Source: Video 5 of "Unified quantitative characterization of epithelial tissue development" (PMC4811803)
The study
The authors film Drosophila pupal epithelia (dorsal thorax and wing), segment and track the cells, and use a formalism based on links between neighbouring cell centres to split local tissue deformation into parts due to each cell process.

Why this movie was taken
It applies the method to a second tissue, one pupal wing; no mutant or treatment is mentioned. (a) E-Cad:GFP, marking apical cell contours, multi-position spinning-disk confocal; the red outline is not explained, probably the analysed region. (b) Tracked patches, about 30 cells each at the start; colours are arbitrary, daughters keep their mother's patch. (c-f) Contraction-elongation rates per patch: tissue G (dark blue), divisions D (green), rearrangements R (magenta), cell shape changes S (cyan). Bar direction is the elongation direction, bar length the rate, averaged over about 2 h windows, so maps may look still at the start and end. One frame per 5 min, 15h00 to 32h15 after pupa formation. Scale bars 50 µm (b), 0.1 per h (c-f).

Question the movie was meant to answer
How does each wing region deform over time, and what are the rate and orientation of each cell process there?

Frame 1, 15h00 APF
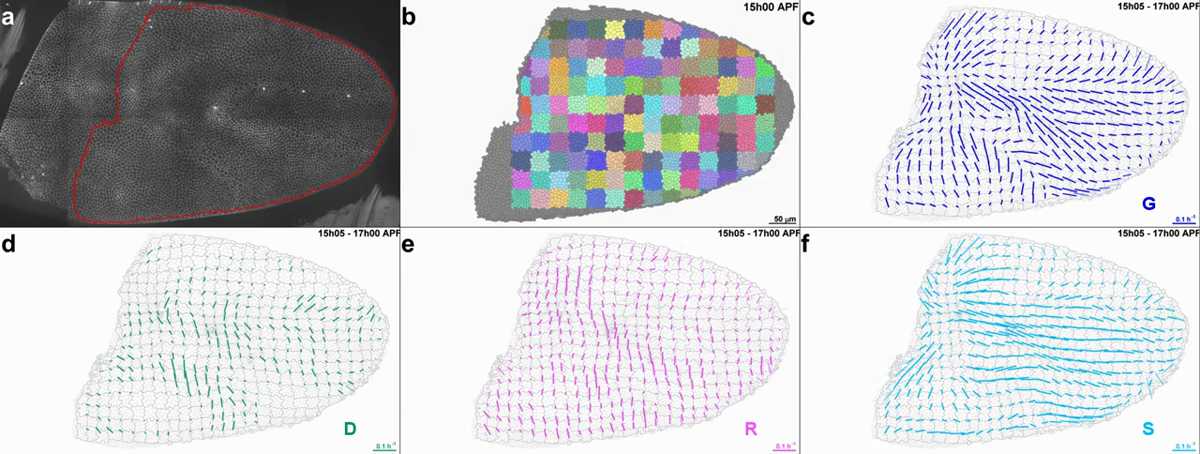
The pupal wing is a flat epithelial sac, and E-Cad:GFP outlines the apical adherens junctions through which its cells pull on one another. From other work, the hinge next to the body contracts while the extracellular protein Dumpy tethers the blade margin to the cuticle, so the blade is stretched from hinge to tip and narrows across (PMC4574473). Its cells can accommodate this by changing shape, exchanging neighbours or dividing, and the experiment measures how much each process contributes, where, and along which axis.

At 15h00 the blade is broad, and its tracked patches are near-square because they have just been defined; their later distortion will record tissue strain. Most cells in the close-up look compact rather than strongly elongated. Over the first averaged window (to 17h00), though, cell shape change is the strongest process, with long bars along the hinge-to-tip axis through much of the blade. Rearrangements, and many divisions, instead extend tissue across that axis. Net elongation therefore varies: roughly toward the tip distally, oblique centrally, and more transverse in part of the proximal blade. Exchanges in that direction cannot relax lengthwise cell stretch; they add to it. The blade is therefore probably not just yielding to the hinge, although these maps show rates, not forces.

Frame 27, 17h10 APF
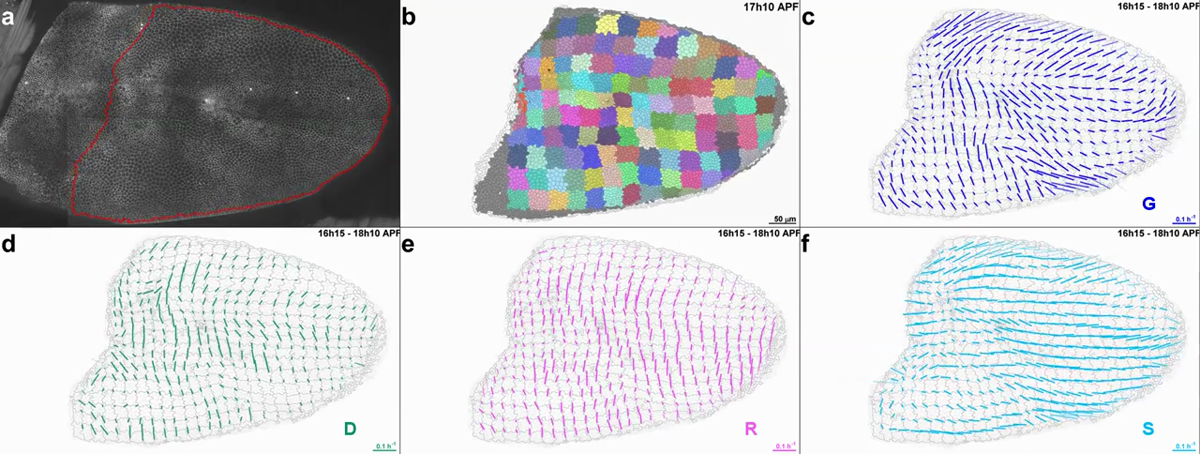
The blade's cells now lengthen along the hinge-to-tip axis almost everywhere: shape-change bars in the proximal anterior and posterior corners, oblique in the first window, have swung into line in the 16h15–18h10 average. Meanwhile, transverse divisions spread into the anterior and mid-distal blade, and transverse rearrangements strengthen toward the tip. These large contributions partly cancel, so net elongation stays modest and regional, fanning obliquely anteriorly and distally but remaining more transverse in the proximal posterior. Most patches are still blocky; some near the hinge have narrowed and bent.

Cross-axis division, like cross-axis exchange, leaves cells relatively longer along the blade, because it splits each cell into two daughters lying side by side. Part of the cell elongation is therefore probably generated within the tissue, alongside the hinge pull. These maps cannot identify the source, but other wings suggest one: at 16–18 h, Fat-Dachsous polarity acting through the myosin Dachs favours both cross-axis divisions and cross-axis exchanges, before hinge tension opposes it (PMC7617321). Cross-axis exchange also persists when margin attachment is weakened in dumpy mutants, so it is probably autonomous (PMC4574473).

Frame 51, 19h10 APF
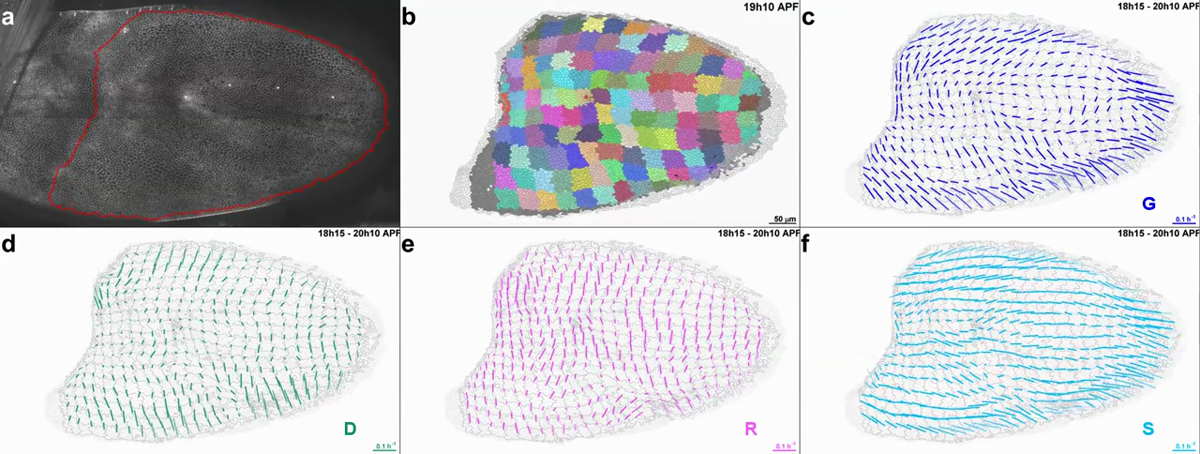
The blade is now flowing faster toward the hinge, and its net stretch is becoming concentrated near the tip and margins. A bright cell marking the central proximal blade has moved about 37 µm hingeward in two hours, twice its earlier displacement, and one near the tip, previously still, has moved about 30 µm. The tip outline has hardly moved, and previously untracked cells now fill a rim between it and the tracked patches. That fits a hinge pull against an anchored margin, though some rim cells may simply have entered the segmented plane.

By 18h15–20h10, net elongation has become longest at the tip, along the hinge-to-tip axis, and oblique along the margins. The central blade barely deforms, although its cells keep lengthening: cross-axis rearrangements still largely cancel that shape change. A short stretch of posterior margin at mid-blade is an early exception, where exchange has turned oblique, beside patches that are poorly tracked. The division contribution has faded centrally and strengthened along the posterior margin, so proliferation is probably regionally staggered. Near the anterior hinge, transverse rearrangements and divisions accompany weaker cell lengthening, and tissue there now extends parallel to the hinge.

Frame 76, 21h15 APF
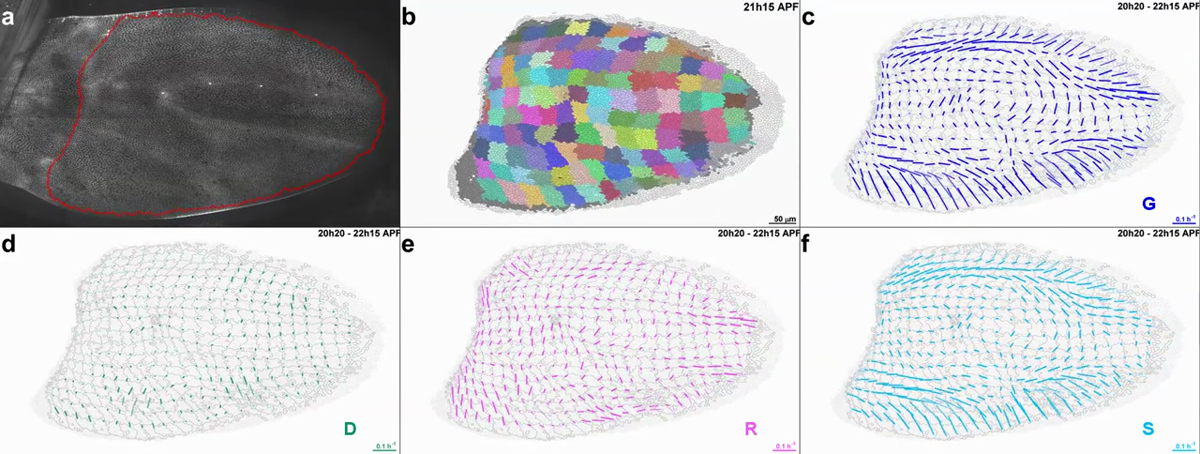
The wing's cells are starting to switch programs. At the tip, neighbour exchanges that extended tissue across the blade now extend it from hinge to tip, and so do those in a separate stretch of posterior margin at mid-blade. Summed over the blade, the lengthwise and crosswise exchanges now about cancel. Exchanges toward the tip can carry stretch that cell shape had been absorbing. Accordingly, shape-change bars shorten at the tip while net elongation there stays strong, which suggests that rearrangement is becoming relaxation under load. Exchanges next to the posterior hinge remain largely transverse.

The division contribution has almost vanished; what remains is mainly distal and posterior. This fits other wings, in which most divisions are over by 22 h (PMC4574473), although loss of a shared division orientation would look similar.

Cell lengthening has weakened centrally but persists in bands near both margins, where net elongation is oblique with opposite tilts proximally. Patches beside the posterior margin have sheared into slanted parallelograms, so the interior is probably sliding hingeward past attached margins. Between these bands, weak distal net elongation runs across the blade, as reported where a Dumpy-rich stripe ties tissue between veins L3 and L4 to the cuticle (PMC4574473). E-Cad:GFP bands at L4 and the posterior crossvein are just emerging, so veins are probably starting to differentiate.

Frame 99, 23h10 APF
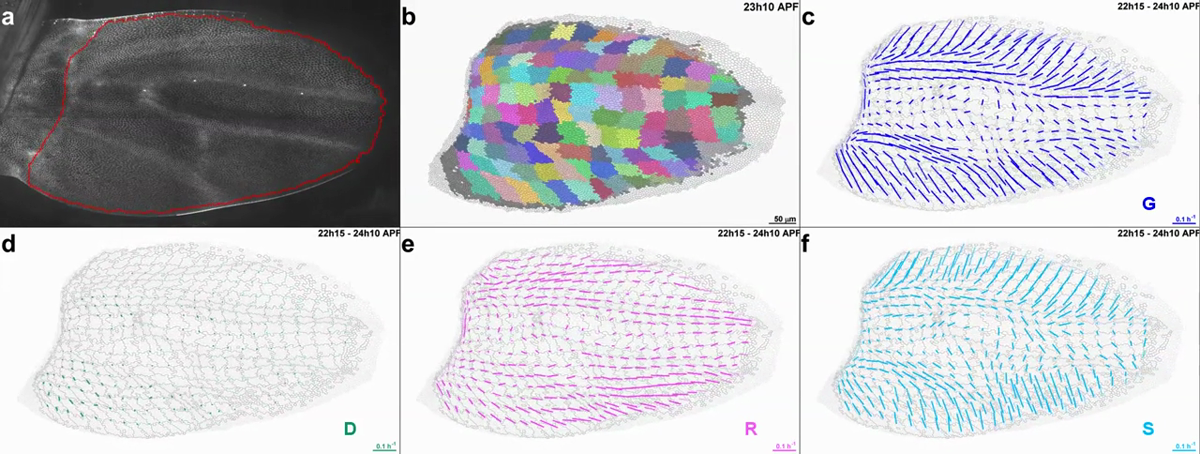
The blade has now largely switched programs: neighbour exchange extends tissue from hinge to tip across most of it. Since the tip and posterior margin reversed first, strong lengthwise exchange has spread along the anterior side and inward, and only patches bordering the hinge lag.

Shape change has reversed too, its bars now transverse or steeply oblique distally and along both margins; blade-wide, the sign changed near 22h30. As these are rates, the cells are probably losing lengthwise elongation rather than becoming wide. Exchanges thus convert stored cell stretch into rearrangement, supporting relaxation under load; in other wings, cutting the hinge from the blade nearly abolishes these lengthwise exchanges (PMC4574473). Between the bands, the proximal-central blade deforms little because both exchange and shape change are weak there.

Shear has intensified along the margins: net elongation is oblique, with mirror-image tilts anteriorly and posteriorly, posterior patches lean further and the distal rim widens. That is expected if the interior slides hingeward past anchored edges. Tissue at the hinge border extends parallel to it, as if compressed lengthwise by arriving cells.

The residual division contribution now lies mainly in the proximal posterior; distally it has gone. E-Cad:GFP bands have sharpened further, and the posterior crossvein is distinct, so vein differentiation probably continues during flow.

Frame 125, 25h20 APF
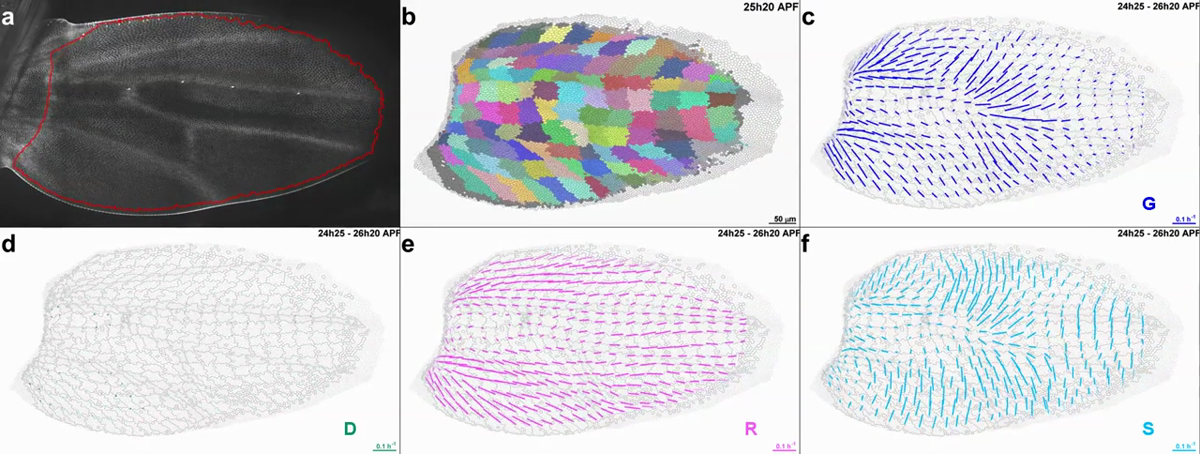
The wing's relaxation program has now reached the hinge: patches bordering it, the last to lag, have mostly turned their neighbour exchange lengthwise. The strongest exchange lies in the proximal half, especially toward its two corners, running obliquely posteriorly. Near the tip, exchange has weakened in the two bands that led the switch but has filled in between them.

The tip has changed role. Net elongation there has collapsed, while cells still lose lengthwise elongation (transverse shape-change bars) and exchange neighbours lengthwise. The two nearly cancel, so distal cells are probably rounding up and repacking within tissue of almost fixed shape. Distal tissue has also nearly stopped flowing: about 7 µm since 23h10, against about 28 µm near the anterior crossvein. The strongest deformation in the blade's interior is now a fan at mid-blade, whose mirror-image oblique bars converge between veins L3 and L4. It had lain farther toward the tip, so a deforming front is probably sweeping hingeward, perhaps as cuticle attachment gives way, which is a guess.

In the proximal corners shape change is weak, so exchange itself produces much of the tissue's extension. Hinge-border tissue no longer extends parallel to the edge, so the apparent compression there was transient or has been overtaken by stretch.

Divisions contribute almost nothing now. The E-Cad:GFP bands form a recognisable vein pattern, consistent with differentiation proceeding alongside repacking.

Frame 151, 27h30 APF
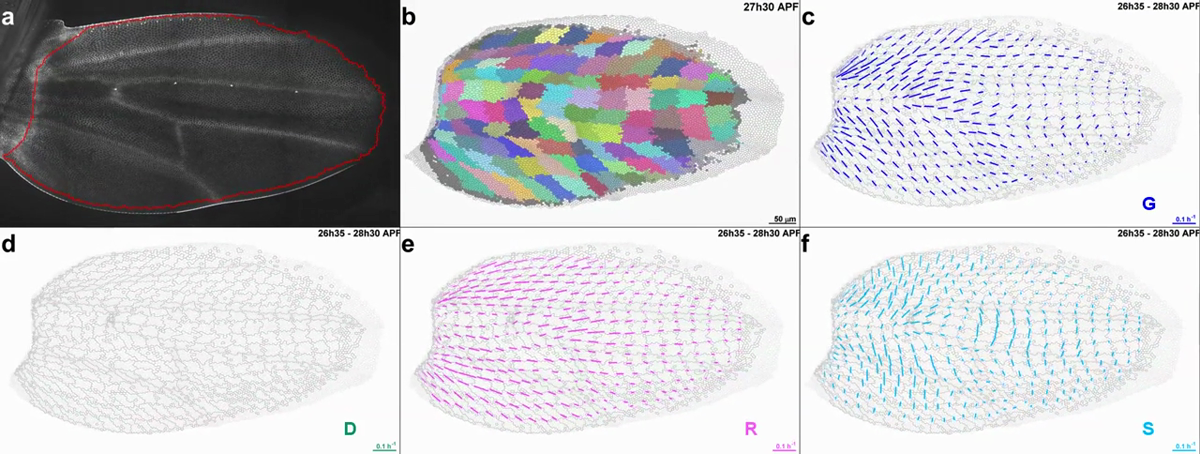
The blade is settling from the tip toward the hinge. Net elongation has almost vanished distally, and the strong oblique mid-blade fan has weakened and moved hingeward, its convergence now close to the anterior crossvein; the longest bars lie near the anterior hinge. Lengthwise neighbour exchange, strongest near 25 h, has roughly halved across the blade: it has fallen most toward the tip, clearly in the posterior-proximal corner, and hardly at all near the anterior hinge. Cells are also losing lengthwise elongation more slowly distally and toward the posterior margin, though transverse shape-change bars persist in the middle of the blade. Both rates falling together is expected if stored cell stretch is running out and the hinge's pull is easing, but rising resistance to exchange could look similar. The same tip-first decline is seen in other wings (PMC4574473).

Near the anterior hinge, shape-change bars have lengthened obliquely, so cell shape now contributes, with exchange, to the slanting strain there.

Tissue near the anterior crossvein still moves hingeward, about 26 µm since 25h20, while distal tissue is almost still, and patches distort only slightly further. Division stays negligible. The E-Cad:GFP vein bands persist and sharpen along L2, with the posterior crossvein in place, so vein differentiation probably continues as bulk flow wanes.

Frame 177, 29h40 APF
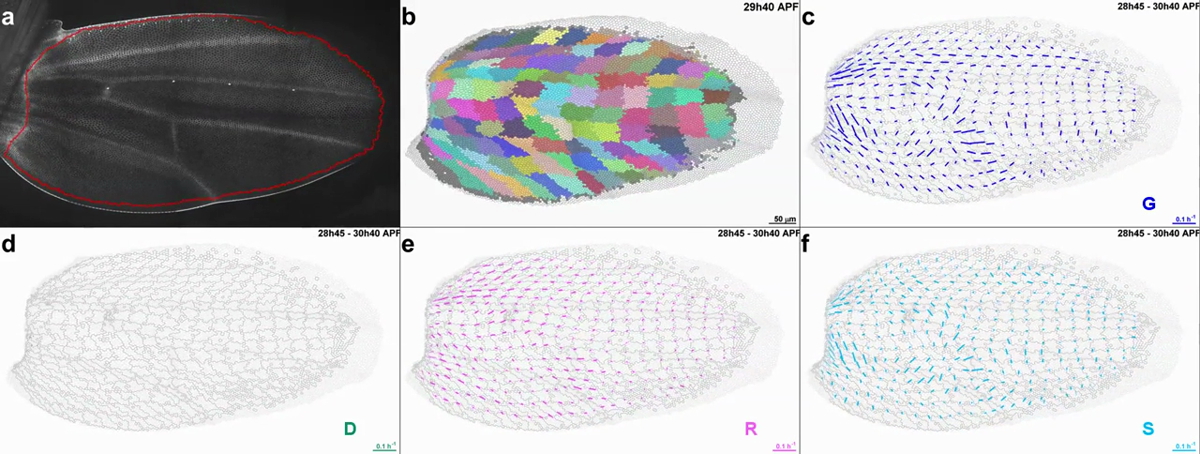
The blade's shared stretch-and-relax program is running down, leaving local deformation in which cell shape plays a growing part. Lengthwise neighbour exchange has shortened steadily almost everywhere and stays appreciable only toward the hinge, while the transverse shape-change bars that marked cell relaxation in mid-blade have nearly gone. Divisions still contribute nothing visible.

In the posterior half, shape change no longer opposes net elongation but matches it. Both run steeply oblique beside the posterior hinge, and both turn nearly lengthwise in a small area around the posterior crossvein. That pocket has stayed active while the surrounding fan retreated: exchange carried much of its strain at first, and cell shape has since taken over a larger share. This would fit a stiffer epithelium that resists exchange, although the driving stress may simply be too small or brief to trigger it. Vein cells might pull locally near the crossvein, but that is a guess.

Tissue near the anterior crossvein still creeps hingeward, about 15 µm since 27h30, roughly half the previous distance, with little further patch distortion. Settling is therefore not a simple tip-to-hinge sweep, since strain outlasts it in the posterior mid-blade.

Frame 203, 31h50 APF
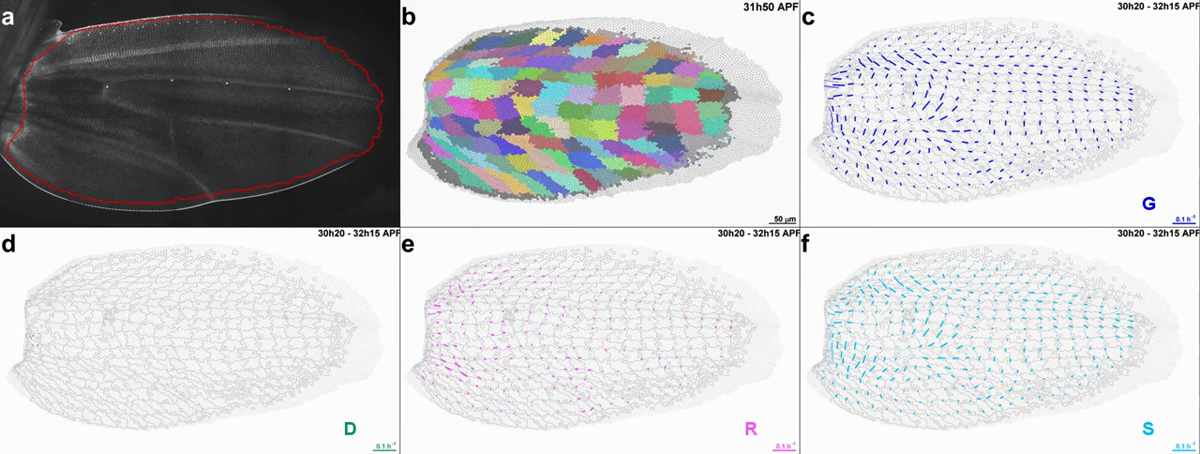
The wing's cells have nearly stopped exchanging neighbours, so the small deformation left in the blade is now mostly change in cell shape. In the final average (30h20–32h15), rearrangement bars have shrunk almost to nothing distally and survive weakly near the hinge, while divisions remain negligible. Shape change now closely matches net elongation across most of the blade, not only posteriorly: transverse in mid-blade, roughly lengthwise at the tip, and oblique beside the anterior hinge, where the tilt has reversed. Matching bars show that cells deform with their tissue, not that they would recoil if released.

Patches barely move or distort further, so hingeward flow has almost halted and their sheared forms remain as the record of earlier flow. This fits an epithelium settling into a stable packing, perhaps with less easily remodelled junctions, though weak residual stress alone could explain so little exchange.

The lengthwise strain near the posterior crossvein has fallen to about a quarter, which argues against sustained pulling by vein cells. The E-Cad:GFP bands at L4 and both the third vein and posterior crossvein have also faded relative to their surroundings. Vein junctions may hold less E-Cad or may be leaving the imaged plane as the veins fold; the movie cannot tell which.

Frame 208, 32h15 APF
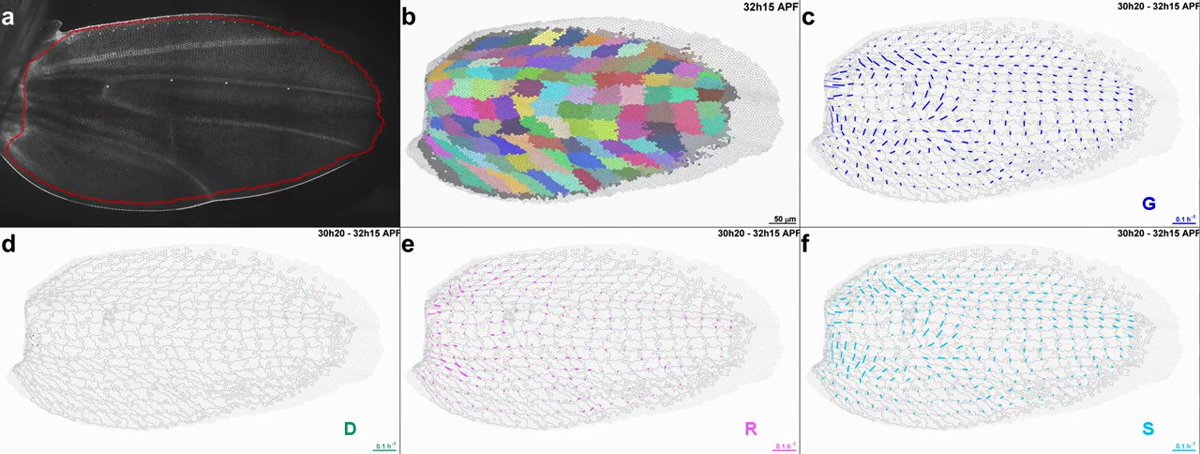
The blade has not visibly changed in these last 25 minutes: its tracked patches keep their positions and sheared outlines, so hingeward flow has essentially stopped by 32h15. The rate maps add no independent evidence, because they still show the same 30h20–32h15 average.

The patches now hold the wing's history. They remain strongly slanted along the posterior side and blockier centrally and distally, as expected if the interior slid past anchored margins while cell stretch and neighbour exchange partly cancelled elsewhere. The blade outline is about 13% narrower than at 15h00, while its tip has moved only about 20 µm. Hours of lengthwise exchange have probably made part of this change lasting. The absence of springing back does not prove it, because the hinge and margin may still be holding the tissue under load.

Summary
The pupal wing reshapes as its hinge, known from other work to contract, pulls a blade anchored at its margin by Dumpy (PMC4574473); E-Cad:GFP reports cell outlines, not these forces. At 15h00–20h10, cells elongated from hinge to tip while neighbour exchanges and oriented divisions extended tissue across the blade. These opposing contributions left modest net deformation centrally and stronger stretch near the tip and margins. Division contributions largely faded by 21h. Exchange turned lengthwise first at the posterior margin and tip, blade-wide near 21h15, and at the hinge border by about 25h; cells began losing elongation near 22h30. Net stretch then collapsed at the tip while an oblique fan of deformation swept hingeward. Exchange peaked near 25h, halved by 27h30 and had nearly stopped by 32h15. The central proximal blade flowed about 200 µm hingeward, shearing marginal patches in mirror-image directions, and the blade narrowed by about 13%. Vein bands emerged from about 21h and partly faded after 29h40.

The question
The movie answers this clearly for deformation type, orientation and timing in one wing, and only partly for exact rates, since bars are averaged and carry no error estimates. At 15h00 and 19h10, shape change is lengthwise and strong, opposed by transverse rearrangement and division; net elongation is regional, becoming strongest at the tip and oblique along the margins. At 25h20, rearrangement is lengthwise or oblique, strongest proximally, shape change is largely transverse, the tip barely deforms and net elongation fans out at mid-blade. At 29h40 and 32h15, rates are small and shape change increasingly matches net elongation. The maps do not identify the forces, show wing-to-wing variation or include area change.

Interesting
1. Early exchanges and divisions extend tissue across the blade, which adds to lengthwise cell stretch. Other work points to an active cause: Dachs favours both at 16–18 h (PMC7617321), and cross-axis exchange persists in *dumpy* mutants (PMC4574473). The division contribution here stays mostly transverse until it fades, whereas other studies report divisions turning lengthwise by about 20 h; measuring division angles directly in this wing would show whether the method or the wing differs. Mapping exchange regionally in *dachs* wings would test the cause.

2. Exchange reverses first at the posterior margin and tip, and last at the hinge. Local stress could set this order, or a patterned change in junction remodelling could. I am confident of the order at two-hour resolution, less so of the posterior margin, where tracking is patchy. Severed wings show that lengthwise exchange needs hinge tension and follows stress with a delay (PMC4574473), but not what sets the regional order. Test with local tension and E-Cad turnover measurements.

3. From about 23h to 28h the fan's convergence between veins L3 and L4 moves from the distal blade to near the anterior crossvein, and tissue behind it stops deforming. A Dumpy-rich stripe ties this region to the cuticle (PMC4574473), so the front might mark its progressive release; that is a guess. Test by imaging tagged Dumpy during the sweep, or by cutting the stripe early.

4. Four bright E-Cad:GFP points present at 15h00 move hingeward and come to lie one at the anterior crossvein and three along L3. This matches the adult pattern of campaniform sensilla (PMC7252329), so their identity is likely; passive transport is less certain. Test with a sensory-organ marker, and by comparing their paths with neighbouring cells.

